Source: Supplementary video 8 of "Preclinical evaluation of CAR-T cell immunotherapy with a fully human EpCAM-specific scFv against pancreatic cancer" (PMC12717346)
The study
The authors build CAR-T cells that recognise EpCAM, a surface protein on many epithelial tumour cells, with a CD28 (28 CAR) or 4-1BB (BB CAR) costimulatory domain, and test them on pancreatic cancer models.

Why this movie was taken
It is part of a specificity test in 3D culture. EpCAM-positive BxPC-3 pancreatic cancer cells (green, GFP) and EpCAM-negative hTERT-HPNE normal pancreatic duct cells (red, RFP) were mixed 5:1 and formed into a spheroid in a low-attachment well. BB CAR-T cells, with no fluorescent label described, were added at 4:1 effector to target. Single panel: bright field merged with GFP and RFP; overlap looks yellow. Incucyte imaging every 4 h for 3 days; clock printed. Scale bar 600 µm.

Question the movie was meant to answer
How do the green and red cell populations in a mixed spheroid each change over time in the presence of BB CAR-T cells?

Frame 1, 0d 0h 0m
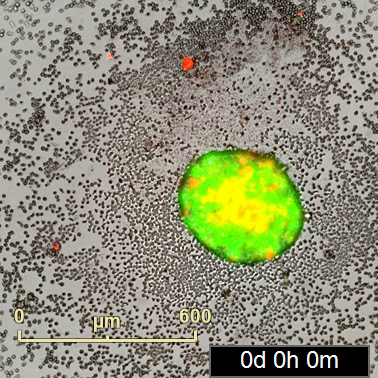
The CAR-T cells have just been given a compact tumour-like tissue to attack, and there is no clear sign yet that they have damaged it. The spheroid, about 400 µm across, combines EpCAM-positive BxPC-3 cancer cells (GFP) with a minority of EpCAM-negative hTERT-HPNE duct cells (RFP). BxPC-3 cells make up most of the mass and its smooth, tightly bounded rim, while HPNE cells gather mainly toward the centre with a few patches near the edge, probably because the two types sorted by differences in adhesion as they aggregated. Where both reporters overlap, the cells are most likely stacked in depth rather than carrying both. A few HPNE cells or small clumps remain outside.

The small, unlabelled round cells carpeting the well are presumably the T cells. Most are dispersed rather than clustered, and many already lie close to the spheroid. They are taken here to be BB CAR-T cells, but the 28 CAR version is not excluded and nothing in the images distinguishes them.

In general, when a CAR binds its antigen, its CD3ζ domain triggers release of perforin and granzymes and of cytokines, while the costimulatory domain (4-1BB in BB cells, CD28 in 28 cells) supports T-cell activation and survival. The test is whether BxPC-3 cells lose GFP while neighbouring HPNE cells keep RFP. HPNE cells could still suffer bystander damage from cytokines or from the collapse of the surrounding tissue.

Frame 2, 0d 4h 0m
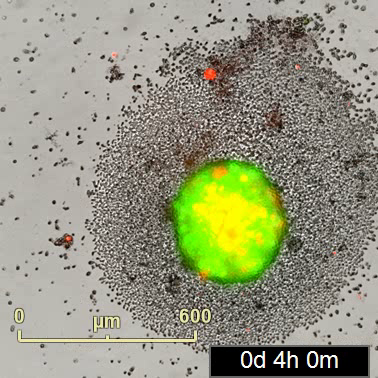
The T cells have massed around their target, but the spheroid is still holding together. Over four hours the dispersed, presumed CAR-T cells have cleared from the outer well and packed into a sheet nearly 1 mm across that surrounds the spheroid. This is probably mostly passive: cells that cannot grip a low-attachment surface roll to the lowest point of a rounded well. Control T cells around a similar mixed spheroid form the same kind of sheet by 4 h, and the sheet here is fairly even rather than heaped against the tumour cells, so gathering alone is not evidence of antigen recognition or chemotaxis. Either way, many more T cells can now touch the EpCAM-bearing rim.

BxPC-3 cells keep strong GFP and a continuous border, and the HPNE core keeps its RFP. The edge patches of HPNE cells have changed position and the outline is differently oriented, most likely because the loose spheroid shifted and turned. CAR binding and granule release may have begun at the surface, but any killing is not yet large enough to see as lost reporter.

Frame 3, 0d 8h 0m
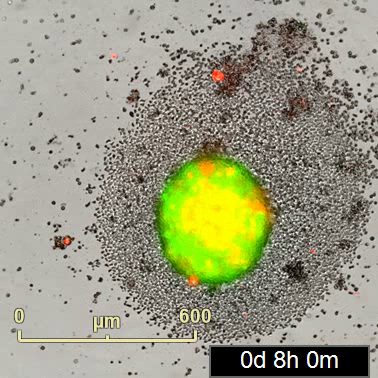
The T cells are starting to gather into local clumps while the tumour mass still stands, so any early activation has not yet produced visible bulk killing. Their sheet has drawn in slightly, and several darker knots have formed or become denser, the clearest a short distance from the spheroid. Activated T cells can stick together through LFA-1 and ICAM-1 (PMC6143661), but control T cells around a similar mixed spheroid also show some knots by 8 h, so part of the clumping needs no CAR signal; trapped debris or passive packing could contribute.

The spheroid has shifted without much turning and keeps its diameter. BxPC-3 cells retain strong GFP, with only a faint tuft at one edge that may be a few cells loosening. HPNE cells are certainly not losing RFP: their central overlap region is broader, through more reporter, rearrangement or a change in focus. One HPNE clump now protrudes past the BxPC-3 border, perhaps being sorted outward or losing anchorage; nothing shows that T cells caused this.

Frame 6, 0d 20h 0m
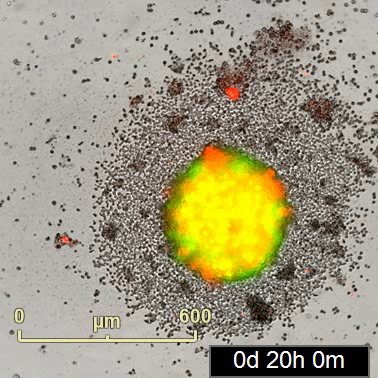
BxPC-3 cells at the surface begin to lose GFP, the first change in the direction expected of EpCAM-directed killing, while RFP from HPNE cells spreads outward. GFP in the outermost 25–30 µm falls by roughly a fifth between 8 and 20 h, more on some sides than others, while the interior stays near display saturation. Control T cells cause no such rim loss over the same time.

The overlap region spreads steadily from the core almost to the border, leaving GFP-only BxPC-3 cells as a thin, broken rim. Central overlap also broadens with control T cells, so that part probably reflects HPNE growth or reporter build-up; its extension into the rim is what differs here. HPNE patches at the border have enlarged and bulge outward, and the clump that protruded at 8 h is still attached, which argues against its losing anchorage.

The spheroid's diameter grows by about 6%, no more than with control T cells, so this looks like ordinary growth rather than loosening. Around it, the presumed T cells form more dark knots while their sheet grows patchier, consistent with continuing activation. Separate HPNE clumps keep their RFP among them.

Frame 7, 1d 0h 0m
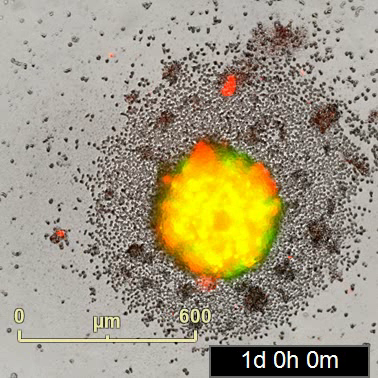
BxPC-3 cells are losing ground at the spheroid surface, where T cells can reach them first. Along the flank that still had GFP-only patches at 20 h, the rim is now mostly RFP-weighted, with a dim, ragged fringe outside it. GFP-only cells persist mainly as short arcs on the other sides. A weakening GFP share at the exposed edge fits contact-dependent CAR killing, in which membrane damage lets GFP leak out. HPNE spreading over the rim or slight rotation could contribute, and no individual killing contact is resolved.

The small RFP-weighted spot in the centre is also clearer, but T cells need not have reached it: HPNE enrichment or stressed, poorly supplied BxPC-3 cells could explain it.

HPNE cells keep strong RFP in their border bulges. One lower bulge now continues into a paler, grainy RFP patch beyond the edge, probably cells loosening or being shed, whose viability is unclear. The largest detached HPNE clump has elongated and remains bright. The spheroid's overall size has barely changed, so the mass is still cohesive.

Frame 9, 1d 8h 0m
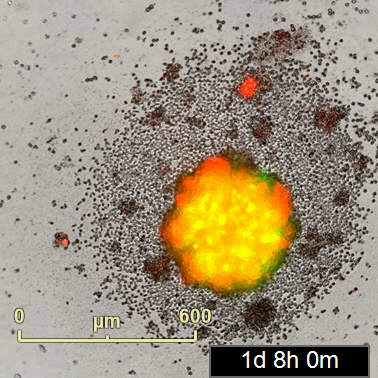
BxPC-3 cells now lose GFP through the spheroid, not just at its exposed rim, consistent with EpCAM-directed killing reaching deeper. The loss remains graded from outside in: since 1d 0h GFP has dropped by about a third in the outermost 25–30 µm but by only about a tenth in the core, although display saturation may hide some core loss. It speeds up after 1d 4h, when the interior, until then mostly even GFP–RFP overlap, becomes RFP-weighted with scattered brighter GFP spots, probably surviving BxPC-3 clusters. GFP itself falls, so the change is not simply RFP overlying it. T cells inside cannot be seen; infiltration, cytokines or poor supply could all explain the deeper loss.

GFP-only cells are down to small patches on one side, and HPNE bulges with strong RFP make the opposite border lobed. The spheroid has not shrunk, so dying cells may still be held within it or replaced by HPNE cells. The early central spot is still slightly GFP-poor but stands out less against this wider change.

The largest detached HPNE clump rounds up but stays bright. The pale RFP patch below the spheroid fades from view, so those HPNE cells may have died, dispersed or rejoined the mass.

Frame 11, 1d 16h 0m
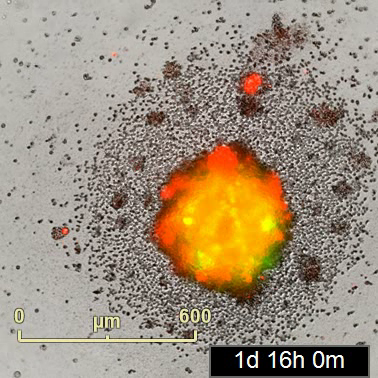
BxPC-3 cells continue to lose GFP through the mass, leaving a few bright pockets in a dimmer interior. The many bright GFP spots of 1d 8h thin out by 1d 12h and are reduced to several clusters nearer the edges by 1d 16h, with an RFP-weighted patch distinct again at the centre. The loss is deepest at the surface, where GFP is down to about a quarter of its starting level, but dimmer GFP still spans most of the interior, so many BxPC-3 cells may remain there. Of the two main GFP-only rim patches, one fades early while the other persists, so killing is uneven; local T-cell access or lower EpCAM could protect the remainder.

T-cell knots also seem to be joining the spheroid. One beside it at 1d 8h can no longer be seen apart from the border by 1d 12h. The large one below draws nearer and is replaced by 1d 16h by a dark fringe at the nearest edge. This would concentrate T cells on target, although dying cells could add to the fringe.

HPNE bulges enlarge and the detached clump stays bright and is now about three times its starting projected area, by growth, flattening or recruitment of more cells, which argues against general toxicity. The unshrunken outline becomes more angular, probably as the surface remodels.

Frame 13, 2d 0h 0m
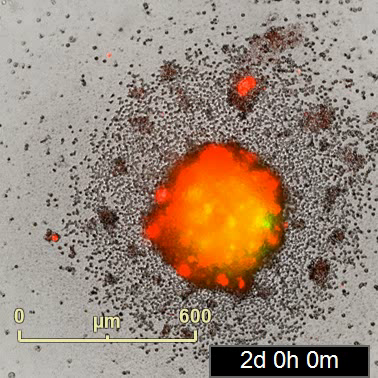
Most of the remaining BxPC-3 pockets are now failing, leaving a spheroid increasingly dominated by HPNE signal. By 1d 20h the isolated bright GFP cluster on one flank is gone and another near the lower edge has faded; by 2d 0h that one has also merged into the RFP-weighted mass. The persistent GFP-only rim patch thins to a trace, so its protection was only temporary. GFP lingers in a small pocket beside it and as patchy overlap inside, which probably includes surviving BxPC-3 cells.

The spheroid keeps its outer size, but along its lower edge the fluorescent tissue draws back, leaving a dark band with rounded HPNE clumps inside. This band is probably T cells mixed with dead BxPC-3 cells, which would explain loss of tumour signal without shrinkage.

The detached HPNE clump has sat in a dark cluster of presumed T cells since 4 h, and a second knot that approached it by 1d 16h has now fused with that cluster, yet RFP stays bright. That suggests contact alone is not quickly lethal to EpCAM-negative cells, though slower injury is not excluded.

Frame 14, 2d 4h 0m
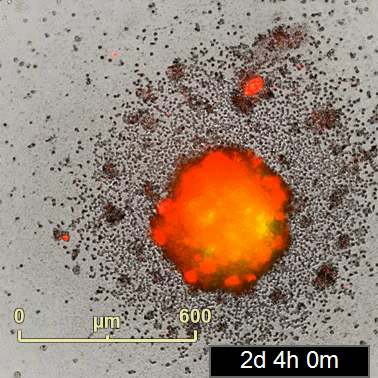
The last distinct BxPC-3 stronghold at the rim is failing, so the mass keeps shifting toward HPNE signal. GFP drops by roughly a fifth in these four hours, about the same fractional pace as in the preceding intervals, and is now roughly a third of its starting level. The small GFP-rich pocket that was bright at 2d 0h dims to a dark, murky patch, and the overlap inside becomes more RFP-weighted with fewer bright spots. This fits continued loss of BxPC-3 cells, though one pocket just inside the rim still shows strong overlap. A faint GFP-weighted spot near the lower flank is more likely a few survivors or remnants exposed by rearrangement than regrowth.

HPNE clumps stay bright in the dark lower band, where dim GFP haze probably marks dying or out-of-focus BxPC-3 cells. The HPNE bulge that was nearly separate on one side now looks continuous with the mass, showing that these cells still cohere.

The detached HPNE clump remains bright beside its T-cell knot but looks more mottled. T cells lying over it or early injury could explain this; RFP alone cannot distinguish them.

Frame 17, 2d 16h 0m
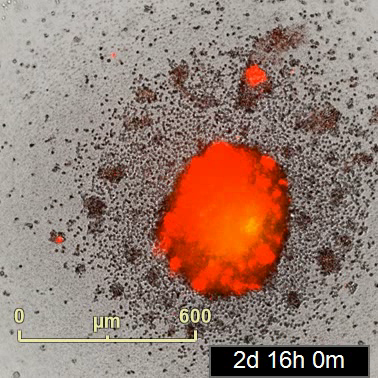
The BxPC-3 population is close to its last detectable reserve, while HPNE cells hold the spheroid together. GFP overlap contracts steadily: its smaller interior spots fade by 2d 12h, the upper half becomes almost purely RFP by 2d 16h, and only one dimming pocket remains inside the flank, within a weak halo. These cells were probably among the last T cells could reach, though the loss alone cannot separate direct killing from cytokine injury or poor supply. The faint GFP-weighted spot near the lower flank also vanishes, arguing against regrowth.

HPNE clumps multiply and merge across the dark lower band and separate into lobes along the flank, either growing into space left by BxPC-3 cells or being exposed as those cells die. The spheroid lengthens slightly without shrinking. A new grainy RFP fringe at one edge may be HPNE cells loosening or early bystander injury.

The detached HPNE clump stays bright beside its T-cell knot and is more compact, weakening the earlier suggestion of injury.

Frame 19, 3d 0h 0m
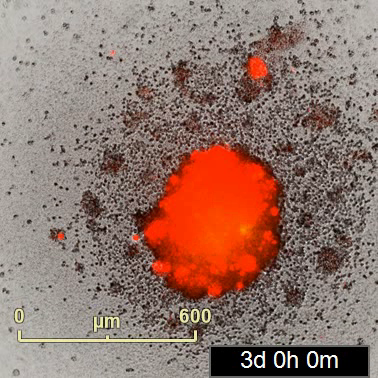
By three days the BxPC-3 population has almost dropped below detection, leaving a mass held together mainly by HPNE cells. The last GFP-rich pocket dims to a small spot, and its surrounding halo fades with it; GFP is now at most about a tenth of its starting level. This extends the EpCAM-selective loss, although a few BxPC-3 cells could survive there.

HPNE cells keep strong RFP. The grainy fringe gives way to a compact lobe with one small clump just outside, probably shed from it, so limited loosening now fits better than widespread bystander injury. More rounded clumps stand out along the lower edge and flank, through growth or uncovering. A T-cell knot beside that lobe comes to abut it as the spheroid shifts toward the knot, so the contact need not reflect T-cell homing.

The detached HPNE clump also remains bright near T cells and covers over three times its starting area. With control T cells, a similar mixed spheroid keeps an intact GFP rim and gains GFP over the same three days, so spontaneous BxPC-3 loss or HPNE overgrowth does not explain the result. CAR-dependent, selective killing is the best reading, though limited HPNE death within the mass could go unseen.

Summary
The CAR-T cells (labelled BB, the 28 version not excluded) should bind EpCAM on BxPC-3 cells and kill them through CD3ζ-triggered granule release and cytokines, sparing HPNE cells that lack the antigen. At 0 h, BxPC-3 cells form most of the spheroid and its rim. The presumed T cells gather around it by 4 h, largely by settling, since control T cells do the same, and form knots from 8 h. By 20 h RFP overlap reaches almost to the border and GFP is already falling in the outer rim. Rim GFP is down by about 40% at 1d 0h and to a quarter at 1d 16h, while the core follows more slowly from about 1d 8h, although saturation may hide some early core loss. Bright BxPC-3 pockets then fail unevenly: about a third of the GFP remains at 2d 4h and one faint spot at 3d 0h. HPNE cells stay bright, come to form the surface and hold together a mass about a quarter wider than at the start. The sequence fits selective killing from the exposed surface inward, but no individual kill or infiltrating T cell is resolved.

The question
GFP from BxPC-3 cells falls from dominant to at most a tenth of its starting level, while RFP from HPNE cells persists and occupies more of the spheroid. The frames at 0 h, 1d 8h, 2d 4h and 3d 0h show this best. The GFP-only record of the same well shows that GFP itself falls and is not merely masked by RFP. With control T cells, a similar mixed spheroid keeps its GFP rim and gains about 45% in displayed GFP, while another CAR-T-treated mixed spheroid repeats the loss; the CAR is therefore the likely cause. The cell populations are answered less well: both signals saturate, wider RFP could mean growth, rearrangement or reporter build-up, and central overlap broadens with control T cells too. HPNE death inside the mass cannot be excluded.

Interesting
First, the spheroid does not shrink as BxPC-3 signal disappears. A companion spheroid that appears to contain BxPC-3 cells alone also loses nearly all GFP under CAR-T attack yet remains as a dark body slightly wider than at the start. HPNE growth is thus not required; retained corpses and T cells could fill the space. I am confident of the size, less of the contents; sectioning with Ki-67, cleaved caspase-3 and CD3 staining would separate these.

Second, HPNE cells come to occupy the rim only under CAR-T attack. With control T cells the BxPC-3 rim stays intact and HPNE edge patches become less prominent, so adhesion-driven sorting alone is unlikely; loss of surface BxPC-3 cells probably uncovers HPNE cells or gives them room. I am moderately sure; confocal or light-sheet imaging would tell uncovering from migration.

Third, many T-cell knots away from the spheroid carry weak RFP-channel signal. It is present by 4 h, before clear killing, and also occurs in knots of control T cells, so autofluorescence, out-of-focus light or pre-existing HPNE debris is likelier than bystander damage. A modest later rise leaves some doubt; T cells imaged alone, plus a death dye, would settle it.

